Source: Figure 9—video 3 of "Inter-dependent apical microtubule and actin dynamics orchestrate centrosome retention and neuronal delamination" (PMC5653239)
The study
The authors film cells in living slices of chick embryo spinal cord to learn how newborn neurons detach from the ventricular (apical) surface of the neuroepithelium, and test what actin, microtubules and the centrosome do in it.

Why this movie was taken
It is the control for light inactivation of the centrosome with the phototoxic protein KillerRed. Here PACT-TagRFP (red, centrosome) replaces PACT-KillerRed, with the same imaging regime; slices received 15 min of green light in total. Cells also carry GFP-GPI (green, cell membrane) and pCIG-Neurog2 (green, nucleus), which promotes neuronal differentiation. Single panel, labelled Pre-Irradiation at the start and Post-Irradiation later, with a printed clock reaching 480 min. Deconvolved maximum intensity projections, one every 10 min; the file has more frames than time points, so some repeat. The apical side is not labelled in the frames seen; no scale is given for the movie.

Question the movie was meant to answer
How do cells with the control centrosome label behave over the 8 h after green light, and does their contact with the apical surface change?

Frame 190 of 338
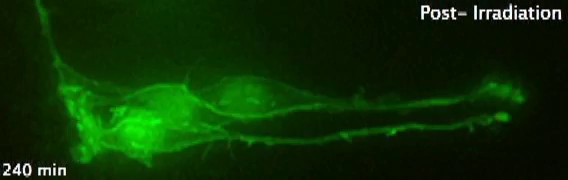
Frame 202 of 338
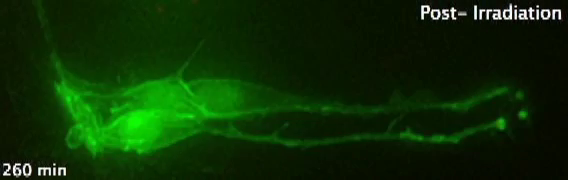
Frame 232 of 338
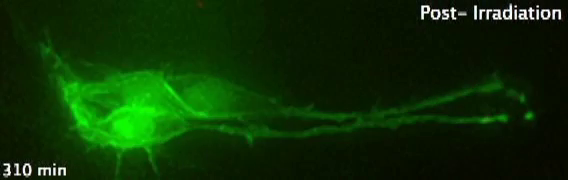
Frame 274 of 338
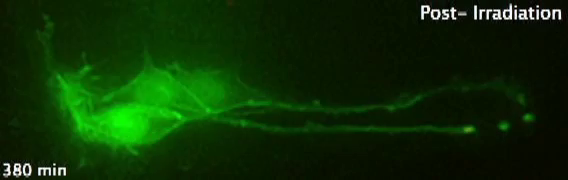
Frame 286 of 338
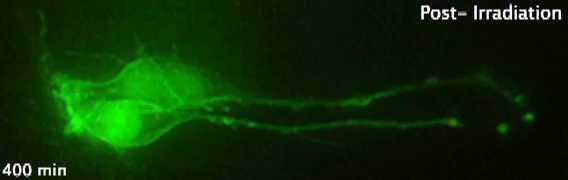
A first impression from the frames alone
Centrosome leaves the tip while the neck is still intact, before the knob is cut off. Frames: PACT-TagRFP lies at the base of the knob up to about 290 min. It is behind the knob by 310 min with GFP-GPI membrane still continuous, and a gap in that membrane appears only between 320 and 330 min. Known: newborn neurons keep their centrosome at apical abscission. Inference: exit is a separate earlier step, so centrosome passage might permit the final constriction rather than the cut merely happening to miss it.

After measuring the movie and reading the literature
Centrosome moves back before the tip is cut
In 2 of 2 newborn nerve cells that could be followed through both events, the centrosome slid back out of the cell's tip while membrane still joined tip and cell, and the tip separated tens of minutes later, an order that the source paper already reports.

What cannot be shown comes first: no movie here perturbs centrosome exit alone, so the claim that exit permits the final cut is untested. What can be shown is an order of events, in two cells, and the source paper already reports it.

A newborn spinal cord neuron must let go of the ventricular surface while keeping the centrosome that sits at its tip. In the lower cell of this control movie, the red centrosome peak lies within 3 pixels of the terminal knob at 290 min, 8 pixels behind it at 300, and 16-20 behind at 310-330. Membrane between the two falls from 0.73 of knob brightness at 310 min to 0.55, 0.34 and 0.13 at 340, the level of separated frames. The lag is about 30 min, at 10 min sampling.

Several measurements weaken this. Red was bleached: at 320 min the spot's red/green ratio, 0.26, hardly exceeds the knob's 0.24. The position is stable for bleed factors up to 0.25 but not at 0.3. At four time points the strongest red excess lay on a shed particle. Identity rests on continuity with the clear spot from 340 min. The second abscising cell cannot be scored.

The DMSO control, with a bright centrosome, is the better case: it is 8-10 pixels behind the tip at 120-130 min with the neck near 0.8 of knob brightness, and separation is complete at 170 min. So the order is seen in 2 of 2 cells where both events are recorded. In Figure 8 video 1 exit is seen at 60-70 min, but the file ends before any cut; earlier, a membrane dip almost to background recovers, so a gap is not proof of a cut. With a microtubule label, exit precedes loss of the apical condensation. In the ML-7 and taxol movies, viewed only by eye, neither exit nor cut is clear.

The paper states that translocation follows constriction and is visible in some cells within a thinned membrane bridge, citing 10 cells. Figure 8A shows it, Figure 9D marks this very cell's abscission site at 220 and 330 min, and Figure 10 places scission last. The discussion compares it with cytokinesis and suggests centrosomal cues for final abscission.

Exit and scission may equally be two results of one constriction: drugs reduce both, and centrosome inactivation lowers detachment without isolating passage. Left as new is only a rough lag in two cells. The finding is real but the paper's own.

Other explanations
1. Neck already severed at 310 min, ends overlapping in projection. For: maximum projection, 10 min steps, small pixels. Against: stepwise fall 0.73, 0.55, 0.34, 0.13; neck 0.80 in the DMSO cell with a bright centrosome already 10 px behind. About 0.1.
2. The spot at 310-330 is GFP bleed-through from a membrane swelling. For: R/G nearly equal to the knob at 320, position lost at bleed factor 0.3, red excess on shed particles. Against: 0.33 and 0.39 at 310 and 330, continuity with the clear spot at 340-480. About 0.1. Even then, the bright DMSO cell keeps the order.
3. Exit and scission are both outputs of constriction and retraction, with no link from exit to cut. Fits all the data; ML-7 and taxol lower both. About 0.55 as the causal reading.
4. Exit permits the cut, by unplugging the neck or by a signal. The paper's sizes (microtubule ring 0.89 um, gamma-tubulin 0.98 um) make a plug possible. About 0.3.
The remaining 0.15 of the causal reading is undecided.

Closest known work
PMC5653239 (source, opened): nearest; same cells, markers, order, and nearly the same causal idea. Left as new: only an approximate lag in two cells, about 30 min here and about 40-50 min in the DMSO cell.
PMC7252506 (opened at passages): cilium remodelling during retraction of the same kind of process; no timing against the cut in those passages.
PMC7892903 (review, opened at passages): cites constriction and abscission; no such timing.
PMC4066580 (Das and Storey 2014): tried, not available; known only as cited in the source for basal translocation and retention.
Piel et al. 2000/2001: not opened; known only as cited in the source.

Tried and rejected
Upper cell as a second in-movie case: rejected, centrosome not locatable at its separation around 250-260 min. Fig 8 video 1 as evidence for the cut: withdrawn, the file ends before it, and its automatic red peak at 80 min fell on the wrong object. Fixed membrane threshold as a cut time: rejected after the dip that recovers in a check. ML-7 and taxol movies as quantitative controls: only viewed. The KillerRed movie (Fig 9 video 2) was not opened, as all five opens are used; its still panel 9C was seen.

